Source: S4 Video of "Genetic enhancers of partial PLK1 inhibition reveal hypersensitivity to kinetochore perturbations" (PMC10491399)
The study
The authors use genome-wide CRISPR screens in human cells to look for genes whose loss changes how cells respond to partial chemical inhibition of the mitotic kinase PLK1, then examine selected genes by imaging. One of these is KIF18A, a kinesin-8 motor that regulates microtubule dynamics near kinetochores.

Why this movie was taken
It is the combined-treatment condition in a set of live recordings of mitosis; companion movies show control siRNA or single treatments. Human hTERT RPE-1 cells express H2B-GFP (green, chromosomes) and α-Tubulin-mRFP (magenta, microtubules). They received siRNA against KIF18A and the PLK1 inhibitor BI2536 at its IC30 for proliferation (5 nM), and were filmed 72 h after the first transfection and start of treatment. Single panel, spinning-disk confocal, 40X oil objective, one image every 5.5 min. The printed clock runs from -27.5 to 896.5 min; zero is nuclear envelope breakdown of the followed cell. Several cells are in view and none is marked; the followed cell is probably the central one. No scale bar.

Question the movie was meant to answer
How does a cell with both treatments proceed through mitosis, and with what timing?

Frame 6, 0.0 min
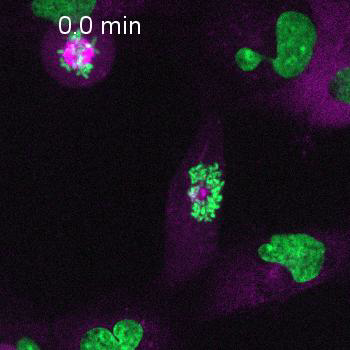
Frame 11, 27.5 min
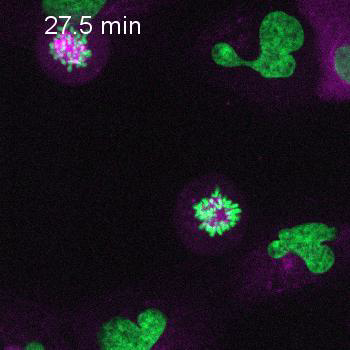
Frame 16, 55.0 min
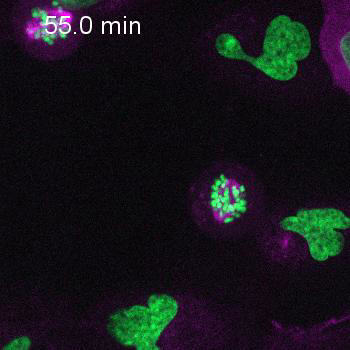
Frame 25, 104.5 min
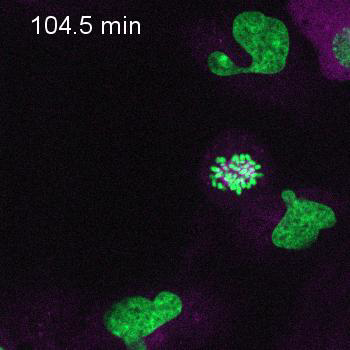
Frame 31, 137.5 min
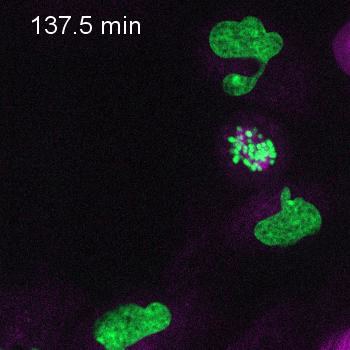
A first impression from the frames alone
Near-15 h mitotic arrest without anaphase, slippage or death. Seen: chromosomes stay condensed from envelope breakdown at 0 min to 896.5 min, with no sister-set separation, decondensation or fragmentation. Notes on single companion cells put anaphase at 44 min with inhibitor alone, 93.5 min with KIF18A depletion alone, and about 150 min in another doubly treated cell. Inference: the delay is more than additive, and outcome varies widely between doubly treated cells. One possibility is a threshold: either enough chromosomes align early and the cell exits, or the spindle degrades and the checkpoint cannot be satisfied. The background does not explain why this cell neither slips nor dies.

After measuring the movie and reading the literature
Doubly treated cell stays stuck in mitosis
A human cell lacking the motor KIF18A and given a weak dose of a PLK1 blocker enters division and stays stuck for almost 15 hours without separating its chromosomes, which is the result the authors chose this movie to show.

What could not be tested comes first: no checkpoint or cyclin B1 reporter, no reversine added to a filmed arrest, no film beyond about 17 h, and no access to the numerical durations. The cause in this one cell is therefore inferred.

The observation is right. From envelope breakdown at frame 6 to frame 169 the followed cell (1 of 1) keeps condensed chromosomes and never forms two sets, a new nucleus or apoptotic fragments. A condensation index is 0.08-0.10 in interphase and has a median of 0.22 afterwards, minimum 0.16. It drifts down late and is ambiguous near 0.15, so the images carry the claim. Three other mitotic cells show no anaphase before leaving view.

Companion timings are also right: 44 min with inhibitor, 93.5 min with KIF18A siRNA and about 150 min in S8, the one same-treatment companion, which divides. SKA1 siRNA with inhibitor arrests to 885.5 min. These are selected single cells and cannot show a more-than-additive delay.

The paper reports the arrest. This recording is the Fig 4A example, labelled NO ANAPHASE at 896.5 min, and the text says most cells that entered mitosis did not finish even after 16 h. By eye about 37 of 40 are unfinished in Fig 4B. Reversine abolishes the population arrest, and a second PLK1 inhibitor gives the same sensitisation.

The threshold idea is weak. Three of about 40 doubly treated cells exit, at roughly 80-153 min, and none later. But KIF18A siRNA alone already leaves about 10 of 37 unfinished, and two of its cells exit late, near 170 and 410 min. Fig 5 finds no extra centromere dispersion from the inhibitor, which speaks against early alignment as the deciding factor. A 1.75-4 h limit is published for KIF18A-inhibitor-sensitive lines. The "spindle degrades" half is also unproved: tubulin falls only after frame 118, long after arrest is established, and recovers slightly in S6.

That the cell neither slips nor dies is not a puzzle: scattered hTERT-RPE1 cells under CENP-E inhibitor persist 10-25 h, and this film ends inside that range. Scattering from about 264 min resembles cohesion fatigue, but my blob count falls and cannot resolve chromatids.

I conclude, at about 0.9, that this is the arrest the authors report, and at about 0.8 that the checkpoint holds it throughout. What is left unreported, an exit window, rests on three exits.

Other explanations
(1) Alignment threshold or closing exit window. Needed tests (exact durations with a bimodality test; live alignment at exit) could not be run; S4 Data was not available. For: by eye 3 exits of about 40, at about 80, 150 and 153 min, none later; a 1.75-4 h limit past which spindle degeneration or cohesion loss gives chronic checkpoint signalling is published for KIF18A-inhibitor-sensitive lines (PMC10907621). Against: only 3 exits; KIF18A siRNA alone already has about 10 of 37 cells unfinished at film end, and two of its cells exit late, at about 170 and 410 min, so a strict window fails in that condition; Fig 5B shows no added dispersion, against the alignment version. About 0.4 as a description of double treatment, 0.15 for the alignment version.
(2) Cohesion fatigue sustains the arrest. For: scattering from about 264 min; RPE-1 scatter at 362 +/- 62 min. Against: no clean plate seen first, blob count falls 23 to 17, centromeres unlabelled; blob count cannot resolve chromatids. Fig 5 shows similar centromere scatter also with KIF18A siRNA alone. About 0.3 as contributor.
(3) Checkpoint-independent failure of anaphase machinery. Against: reversine abolishes the population arrest; inhibitor alone divides at 44 min. About 0.05.
(4) Artefact: wrong cell, splice or phototoxicity. Against: continuous cell and clock, no repeated frames; 3 of 3 single treatments divide. About 0.02.
(5) Uneven knockdown explains variable outcome. Population mRNA is about 0.11-0.12 of control and protein undetectable on blots (S5 Fig), which does not exclude single-cell variation. Untested.

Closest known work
Nearest: PMC10491399 (source, opened): same cell, arrest and treatment, with per-cell durations and reversine. Nothing in the observation is left as new; only the shape of the exit-time distribution is not discussed.
PMC10907621 (opened, passages): KIF18A inhibition raises checkpoint signalling; sensitive cancer lines have a 1.75-4 h limit past which spindle degeneration or cohesion loss leads to chronic arrest; RPE1 is insensitive to the inhibitor alone. Same threshold idea; differs in lines, and in weak APC/C rather than PLK1 inhibition.
PMC3149067 (opened, passages): chromosome scattering in hTERT-RPE1 at 362 +/- 62 min, persisting 10-25 h. Same cell type and similar late look; CENP-E inhibitor instead.
PMC10824666 (opened, passages): KIF18A inhibitors activate the mitotic checkpoint; no PLK1 combination found in the passages.
PMC7900194 and PMC3006339 (abstracts in search only): KIF18A need in unstable tumour cells; competing slippage and death.

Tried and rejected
First tracker jumped to the touching interphase nucleus at frame 121; values after it were discarded and the cell retracked. Blob counting for single chromatids finds about 17-23 objects, too few to resolve chromosomes, so it cannot test cohesion loss. A more-than-additive delay from single cells was rejected: one cell per movie, and Fig 4B shows a long tail with KIF18A siRNA alone. Spindle decline as a cause of arrest was rejected as unproved: it begins near frame 118, about 10 h after the arrest is established; in S6 tubulin falls 168 to 76 then rises to 88; bleaching and focus were not separated. The condensation index is not specific near 0.15 (S8 in mitosis 0.145; S3 re-forming nuclei 0.15). The alignment-threshold idea was marked down after Fig 5.

